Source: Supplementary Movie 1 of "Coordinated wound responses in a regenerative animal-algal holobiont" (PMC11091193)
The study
The authors work on the acoel Convolutriloba longifissura, a marine worm that carries symbiotic green algae (Tetraselmis sp.) between its own cells and can regrow a whole body from tissue fragments. They cut animals in two and study the regeneration of the worm together with its algae.

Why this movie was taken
It is part of the basic description of anterior (head-end) regeneration from tail fragments. It shows the area around an anterior blastema, the new tissue formed at the wound, 2 days after amputation. No gene knockdown or drug treatment is stated; the animal was anaesthetised with MgCl2 for filming. Single panel from an inverted epifluorescence microscope (5x objective): green is chlorophyll autofluorescence, marking the algae; grey is bright field. One image every 4 s for 5 min; the printed clock is minutes:seconds. Scale bar 50 µm.

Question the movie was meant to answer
Where are the algal cells relative to the blastema at this stage, and do they change position over the 5 minutes?

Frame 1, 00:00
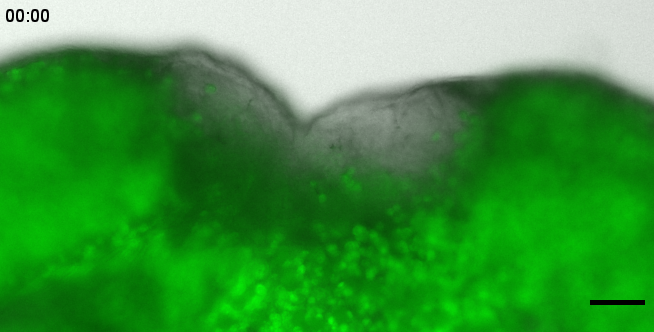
Two days after losing its head end, this tail fragment has built an anterior blastema that is almost free of algae, while the old tissue behind and beside it remains packed with symbionts. In acoels, blastemas are known to form from neoblasts, the worm's stem cells, whose progeny differentiate into new epidermis, muscle and nerve. *Tetraselmis* lives between the worm's cells and supplies it with photosynthetic products, so new tissue must also be repopulated by algae.

Chlorophyll autofluorescence reports where the algae are. It is nearly absent from two pale lobes, together roughly 250–300 µm across, that meet at a notch; the notch probably marks where the wound edges were drawn together. Behind them the signal rises through a dim zone into dense tissue, where single round algae several micrometres wide are resolved. A few isolated algae already sit at the blastema's base and flank, and each lobe holds one alga inside it, some 30–50 µm from the front surface. The flanking tissue looks diffuse because out-of-focus algae blur together in widefield, so the dim zone may be light from deeper algae rather than a sparse population.

One frame cannot tell whether the scattered algae are moving in, were carried in by host tissue, or were left behind at wounding. The next five minutes test whether they change position.

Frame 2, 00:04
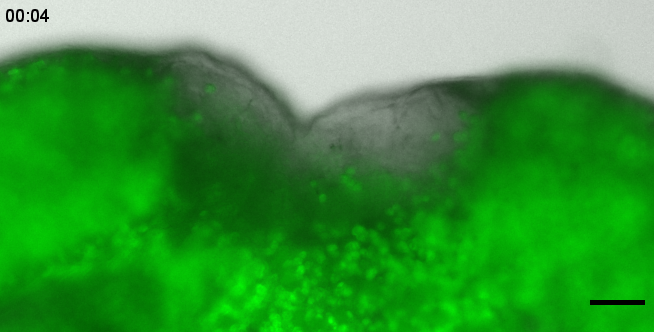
The algae and the blastema hold still over these 4 seconds, while the algae's chlorophyll signal rises. The notch and lobe outlines keep their shape, and the isolated algae at the blastema's base, along with the one inside each lobe, stay in place to within a micrometre or two. The signal brightens by about 5% in both flanks, the dense tissue and the isolated algae alike, so it reflects illumination or photosynthetic state rather than arriving algae. Chlorophyll fluorescence is known to change when dark-adapted algae are first lit (PMC5810273), but a lamp settling after it is switched on would look the same.

The steady positions argue against free swimming: free-living *Tetraselmis* swims with flagella and should cross much of the blastema in this time. In a related acoel, *Symsagittifera*, the symbionts lose their flagella inside the host and live in the spaces between its cells (PMC4183113), and these algae are probably likewise non-swimming and held between host cells. MgCl2 probably keeps the body-wall muscle relaxed, which would explain the steady outline.

Slow transport at micrometres per minute would be invisible in one interval, so gradual repopulation remains untested.

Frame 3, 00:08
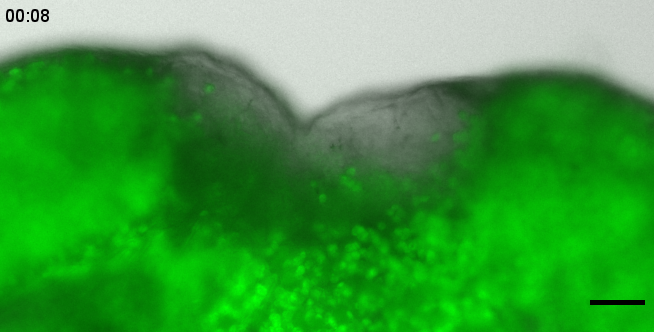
The symbionts stay where they were for another 4 seconds, and the blastema gains no algae. The lone alga in one lobe and the small cluster at the blastema's base shift by no more than a micrometre or two, and the notch keeps its shape.

Their chlorophyll signal climbs by another 4–5%, in the dense tissue and the isolated algae as much as in the blurred flanks. Because the whole population brightens together without moving, the change does not come from algae shifting in depth. The algae's photosystems may be responding to the onset of excitation light, or the lamp may still be settling; the movie cannot separate these. In the flank, the blurred patches also change outline very slightly, which could be small movement of deeper host tissue.

Eight seconds of stability strengthens the case that the algae are held between host cells, but slow transport is still untested.

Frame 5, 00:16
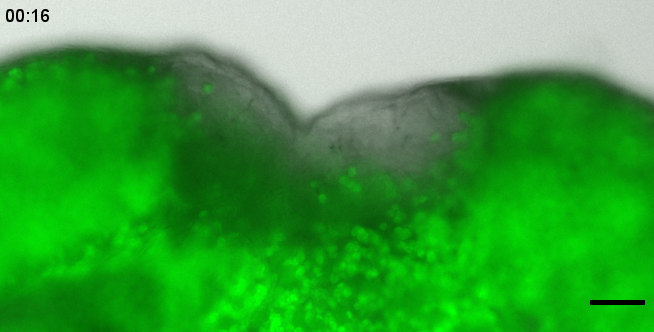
The symbionts still make no net advance into the blastema over these 8 seconds. The lone alga in one lobe and the loose cluster at the blastema's base keep their places and spacing to within about 1–2 µm, and the lobes still meet at the same notch.

The chlorophyll signal rises by a further 5–6% across the whole field, bringing the gain in the old tissue to roughly 17% since the first frame. The rise is similar in both flanks, the dense tissue and single algae, which points to excitation light or to fluorescence induction in the algae, not to new symbionts. On top of this, the old flank tissue is slightly less still. Near its upper edge one alga becomes more distinct and another, by the lobe, fades, without either crossing the tissue. That local difference fits a slight shift in depth, with host tissue carrying its algae in and out of focus. Residual muscle tone under MgCl2 is a possible cause, but focus drift is not excluded.

Any repopulation is therefore too slow to detect over 16 seconds.

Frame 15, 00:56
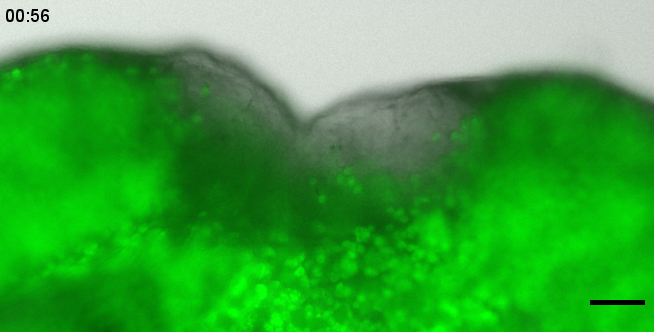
The symbionts are now being shifted locally within the old tissue, but none makes a clear advance into the blastema. Over these 40 seconds, the small cluster at the blastema's base loosens and regroups, with algae changing spacing by about 3–5 µm. At the front edge of the dense tissue, another group changes from a compact clump to a rosette. The lone alga in the notch's neighbouring lobe moves about 3 µm, slightly back toward old tissue.

A single alga beside the loosening cluster stays put, as do the notch and lobe outlines, so stage drift cannot explain these movements. They are slow and uncoordinated, which suits algae being nudged by host cells or weak residual contraction better than swimming. Some apparent regrouping may be algae tilting or changing depth.

The earlier picture of algae held firmly in place therefore needs softening: they seem confined but can be jostled. Such jostling could eventually disperse algae into new tissue, but it shows no net direction here.

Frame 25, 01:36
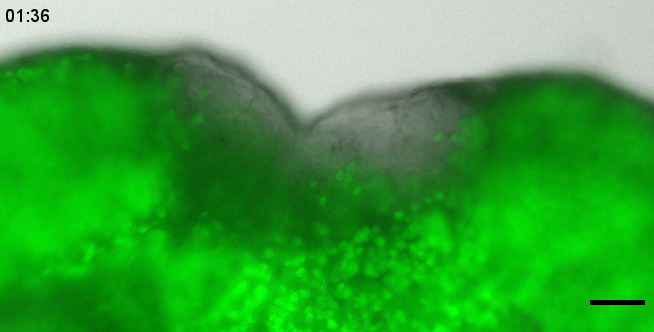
The host tissue keeps jostling its symbionts, but the blastema still gains none. Over these 40 seconds the small cluster at the blastema's base rearranges again: its algae change spacing by several micrometres, while the single alga beside it shifts only about 2 µm. The rosette at the front of the dense tissue loses its compact shape, and the lone alga in one lobe fades with only a small displacement, probably by moving or tilting out of focus rather than losing chlorophyll. Another alga becomes distinct at that lobe's base, but no path into it is visible, so a depth change is likelier than arrival by migration.

The host body itself is beginning to deform: the opposite lobe, the notch and the old flank beside them settle rearward by about 1–2 µm, while the first lobe's outline barely moves. This is smaller than the cluster's regrouping and runs in one direction, so it cannot account for the unequal algal movements. Weak muscle contraction or shape changes in surrounding host cells could drive both; the algae's own motility is not excluded. Their repeated regrouping without net advance supports confined jostling over directed repopulation on this timescale.

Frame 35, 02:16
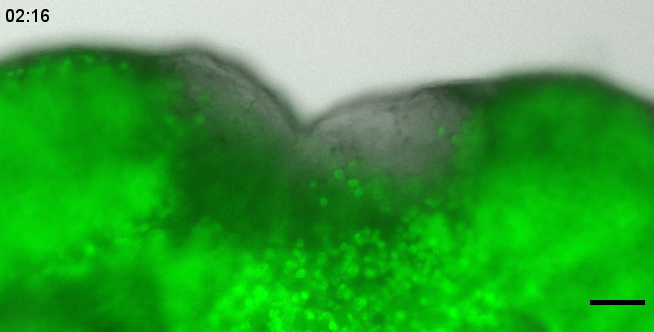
One symbiont at the flank of a blastema lobe now creeps steadily toward the front surface, covering about 6 µm over the 40 seconds, while a neighbour about 15 µm away barely moves. It changes from roundish to narrower as it goes, and its gradual, one-way course differs from the earlier regrouping. It also runs against the host tissue, since that lobe's outline settles about 1 µm the other way. At the lobe's base, another alga moves back toward old tissue by several micrometres, where it blends with a neighbour into an elongated patch.

At roughly 9 µm/min, the first alga moves far too slowly for flagellar swimming. Host cells probably squeeze or carry it through the spaces between them, though deformation or crawling by the alga is not excluded. In *Symsagittifera*, symbionts lose their theca and extend projections between muscle and epidermal cells (PMC4183113), so the narrowing could be real, but tilting would look similar.

In the base cluster, one alga slides about 6–7 µm back toward old tissue until it lies beside another, while the alga nearest the lobe edges about 3 µm forward. The lobes stay almost free of algae. Individual algae can therefore move persistently without the population advancing into the blastema.

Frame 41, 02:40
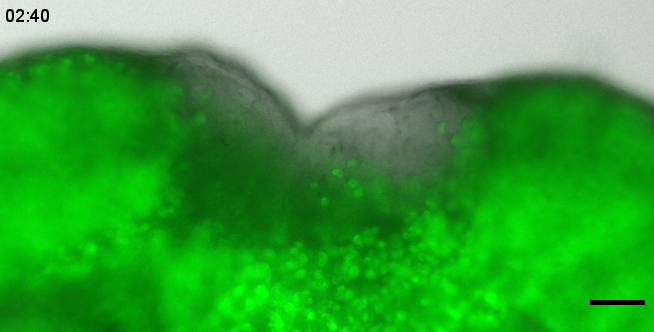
The flank symbiont keeps creeping toward the front surface, about 3 µm further in these 24 seconds, at an average pace close to that before. It remains narrow, and the neighbouring alga still barely moves. Its course follows the edge between old tissue and blastema rather than heading deep into the lobe. Persistence in one direction for about a minute makes random jostling a poorer explanation for this alga. A local push by host cells or slow muscle shortening would fit, but crawling by the alga cannot be excluded.

Elsewhere the host tissue still only rearranges its symbionts: the group at the front of the dense tissue spreads into a looser arrangement, while the cluster at the blastema's base respaces by only about 2–3 µm. The lone alga at its lower edge hardly moves, and the notch and lobes hold their outline, so the movements remain local. The lobes gain no obvious algae, leaving repopulation unobserved on this timescale.

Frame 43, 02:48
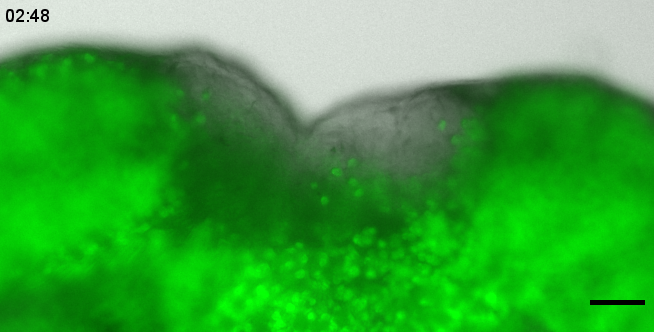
The host tissue is almost quiet over these 8 seconds, and the blastema gains no symbionts. The alga at the flank of one lobe keeps edging toward the front surface, by about 1–2 µm, while its nearest neighbour stays put. A step this small would hardly count alone, but its direction matches the earlier creep and is compatible with the same slow pace. It stays elongated and leans slightly, so it may be turning as host cells press on it, though its own crawling is still possible.

The base cluster pauses: its algae hold their spacing to within about a micrometre, and only their apparent shapes change slightly, which could be tilting or focus. Because the cluster is still while the flank alga moves, the force on that alga is probably local rather than a contraction of the whole blastema. The earlier regrouping therefore looks intermittent, not a steady flow of algae into new tissue.

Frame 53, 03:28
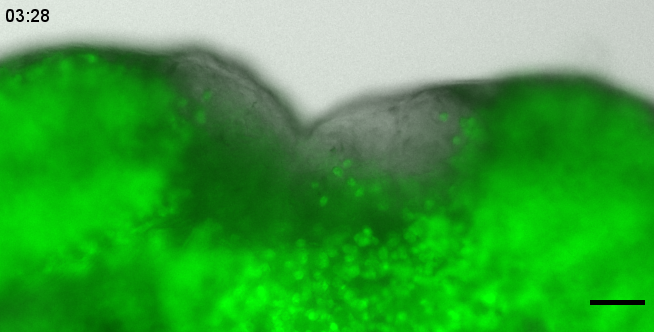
The host tissue is moving its symbionts along separate local paths, and the flank alga keeps creeping toward the front surface. It covers about another 7–8 µm in 40 seconds, steadily and without a jump, while the nearest neighbour again stays put. The pace of roughly 10 µm/min has now held for almost two minutes, which makes a single muscle twitch or random jostling an unlikely cause. Sustained squeezing by host cells fits, as does crawling by the alga itself.

In the base cluster, the pause has ended: one alga slides gradually about 5 µm toward its neighbour until the two nearly touch, while the others hold within 1–2 µm. At the opposite lobe, two things happen in opposite directions. An alga at its outer edge travels about 9 µm rearward along the border of the old tissue. At the lobe's base, the patch that marked one alga swells and brightens, then stretches several micrometres toward the front surface in the last seconds, as if a second alga that had overlapped the first is starting to leave it.

The lobe outlines and notch shift by only about 1 µm, so these opposed movements cannot be whole-tissue drift. They show symbionts that are individually mobile, but not collectively invading the lobes, which remain almost algae-free.

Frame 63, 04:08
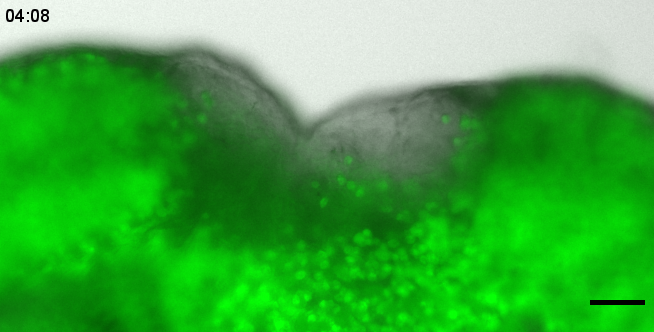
One symbiont now advances into a blastema lobe, while the flank symbiont of the other lobe turns back. At the base of the first lobe, the stretched patch splits in two: one alga stays, and the other moves about 11 µm forward, mostly in the first 20 seconds at around 30 µm/min, until it lies beside the alga already inside the lobe. It dims and lengthens on the way, so it probably tilts or changes depth while passing between host cells. Its intermediate positions are visible, which makes real movement likelier than a focus change. A push by host cells or crawling by the alga could drive it.

The flank symbiont edges about 2–3 µm further toward the front surface, stalls, then drifts back about 5 µm, rounding up from its elongated shape, although turning end-on would look similar. The alga about 20–25 µm behind it stays put, so the reversal is local. Relaxation of host cells that had been squeezing it would explain both the return and the rounding, but a crawling alga could also turn around.

In the base cluster, the nearly touching pair separates: one alga slides steadily about 7–8 µm back toward old tissue, lining up with two others, while its partner moves about 3 µm forward. The diffuse flank group sharpens into distinct algae, probably through a depth change.

Single algae thus enter, pause and reverse independently. One entry is not a population advance, and the lobes remain almost algae-free.

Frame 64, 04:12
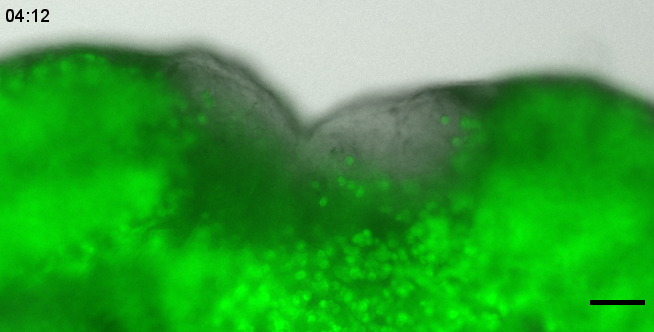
The host tissue keeps its symbionts nearly still over these 4 seconds, and neither blastema lobe gains an alga. In the base cluster, the three algae that lined up earlier keep their spacing, and the lone alga nearer the notch shifts by no more than about 1 µm. The flank symbiont that had turned back moves by a similar amount, slightly away from the front surface. That is compatible with its slow return but too small to confirm that the return continues.

The elongated alga at the cluster's lower edge looks slightly rounder without leaving its place, which would fit tilting or a small depth change between host cells. Just behind the flank symbiont, neighbouring algae also look slightly regrouped, but without a resolvable path.

With the notch and lobe outlines also fixed, this brief quiet fits the intermittent, local rearrangement seen so far. It cannot separate host-driven movement from algal crawling.

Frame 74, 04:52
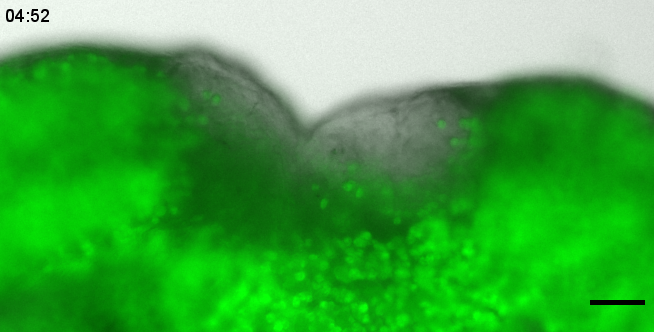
The symbionts are again moving separately, one deeper into a blastema lobe and others back toward old tissue. In the lobe away from the flank symbiont, the alga that recently entered moves about another 8 µm, toward the lobe's middle and slightly forward, and now stands clear of the alga that was already there. It also brightens, so it has probably risen into focus. The two algae beside it move by no more than about 2 µm, so the tissue is not simply carrying all three.

In the lobe beside the notch, the lone alga slides about 6–7 µm toward old tissue, dimming as it goes, probably because it also sinks out of focus. Below it, one cluster alga travels about 8–9 µm in the same general direction until it abuts its neighbour, while the others barely shift. The flank symbiont's return is now confirmed: it retreats another 4–5 µm, faster in the last seconds, with its neighbour nearly still.

The lobe outlines and notch change by a micrometre or less, so local squeezing and relaxing by host cells remains a good explanation, with algal crawling not excluded. After almost five minutes one alga has clearly gone further into a lobe, yet the blastema remains nearly algae-free; repopulation, if under way, is a matter of single cells at this pace.

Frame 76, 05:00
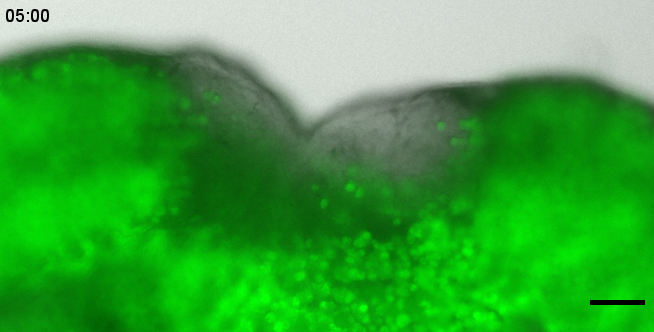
The host tissue is nearly still in these last 8 seconds, except that the flank symbiont continues its retreat from the front surface. It backs away another 1–2 µm in two small steps, while its neighbour stays within about a micrometre. By the distances noted so far, it has now given back roughly half of its advance. Slow relaxation of surrounding host cells would explain this, but so would a crawling alga that turned around.

In the other lobe, the alga that entered from the base keeps its new place beside the earlier resident, to within about a micrometre. The distinct algae of the base cluster hold their spacing similarly, and the fainter one nearest the notch blurs slightly, probably by sinking further out of focus.

Over five minutes, then, single symbionts made local, often reversible moves of several micrometres at the blastema's base and flanks, and one travelled more than 20 µm into a lobe and stayed. Meanwhile the lobe beside the notch, with its neighbouring flank, settled rearward by about 4–6 µm, so the host body was slowly deforming despite MgCl2. The lobes gained one alga, not a population. If algae do repopulate this blastema, it must be slower, or happen at another stage.

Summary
Two days after amputation, the tail fragment has an anterior blastema of two pale lobes meeting at a notch. Known acoel biology says such tissue comes from neoblasts, which the movie does not show. Chlorophyll reports algae packed in the old tissue, scattered singly at the blastema's base and flanks, and one inside each lobe (00:00).

The algae barely moved at first (00:00–00:16), but their chlorophyll signal rose by about 15–18% everywhere, then levelled off. The rise follows the start of imaging and could be fluorescence induction or lamp settling. By 00:56 the base cluster was respacing by several micrometres; it later paused (02:48), two of its algae drew close (03:28) and they separated (04:08). One flank alga crept about 20 µm toward the front surface from 01:36 to about 03:36 at 8–10 µm/min, then gave back about half by 05:00. In the other lobe, an alga left the lobe's base at about 03:24, moved about 11 µm inward within half a minute and another 8 µm or more by 04:52, and stayed. The alga nearest the notch slid back and dimmed (04:12–04:52).

The host was not rigid: the lobe beside the creeping alga and its old flank settled rearward by 4–6 µm in total, mostly after 00:56, while the other side hardly settled. The flank alga advanced against this settling, and the entering alga outran its neighbours, so tissue drift explains neither. Host squeezing and algal crawling both remain possible.

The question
The movie answers most of it. Location is clear: most algae lie behind and beside the blastema, a few sit at its base and flanks, and the lobes are almost algae-free (00:00, 05:00). Widefield blur leaves depth and the density of the dim zone uncertain.

Individual algae do change position. The base cluster differs between 00:16, 02:40, 04:08 and 05:00, the flank alga advances and partly retreats, and one alga enters a lobe (03:24–04:52). That lobe held one clear alga at 00:00 and a distinct pair at 05:00; the intermediate positions show that the second came from the lobe's base, although it may also have changed depth. There is no advance of the population as a whole. Five minutes cannot show when the blastema is repopulated. In the paper's companion movie of a newly regenerated head at 3 days, many algae border a smaller clear zone, which suggests filling soon after, but nothing shows that it is the same animal.

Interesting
First, two algae made long runs, each about 20 µm: one reversed, and one entered a lobe, briefly at around 30 µm/min, while their neighbours barely moved. A host cell may push them, or they may crawl; in *Symsagittifera*, symbionts without a theca send projections between host cells (PMC4183113). I am confident of the movement, not of its cause. Imaging host membranes together with chlorophyll, with and without actomyosin inhibitors, and filming freshly isolated algae would separate these.

Second, base-cluster algae regrouped in bouts and one side of the body slowly settled despite MgCl2. This could mean residual contraction or non-muscle cell-shape changes. Confidence in the settling is high, and in the regrouping moderate, because tilting and depth changes mimic it. Fast confocal stacks at several MgCl2 doses, with muscle labelled, would test it.

Third, the lobes stay nearly empty although a single alga can cross more than 20 µm in about a minute and a half. Blastema cells may admit few algae, algae may go back out as often as they enter, or growth may outpace entry. The pattern is clear, but the explanation is a guess. Electron microscopy of intercellular spaces, plus daily confocal tracking of algae until the head has regrown, would distinguish these.

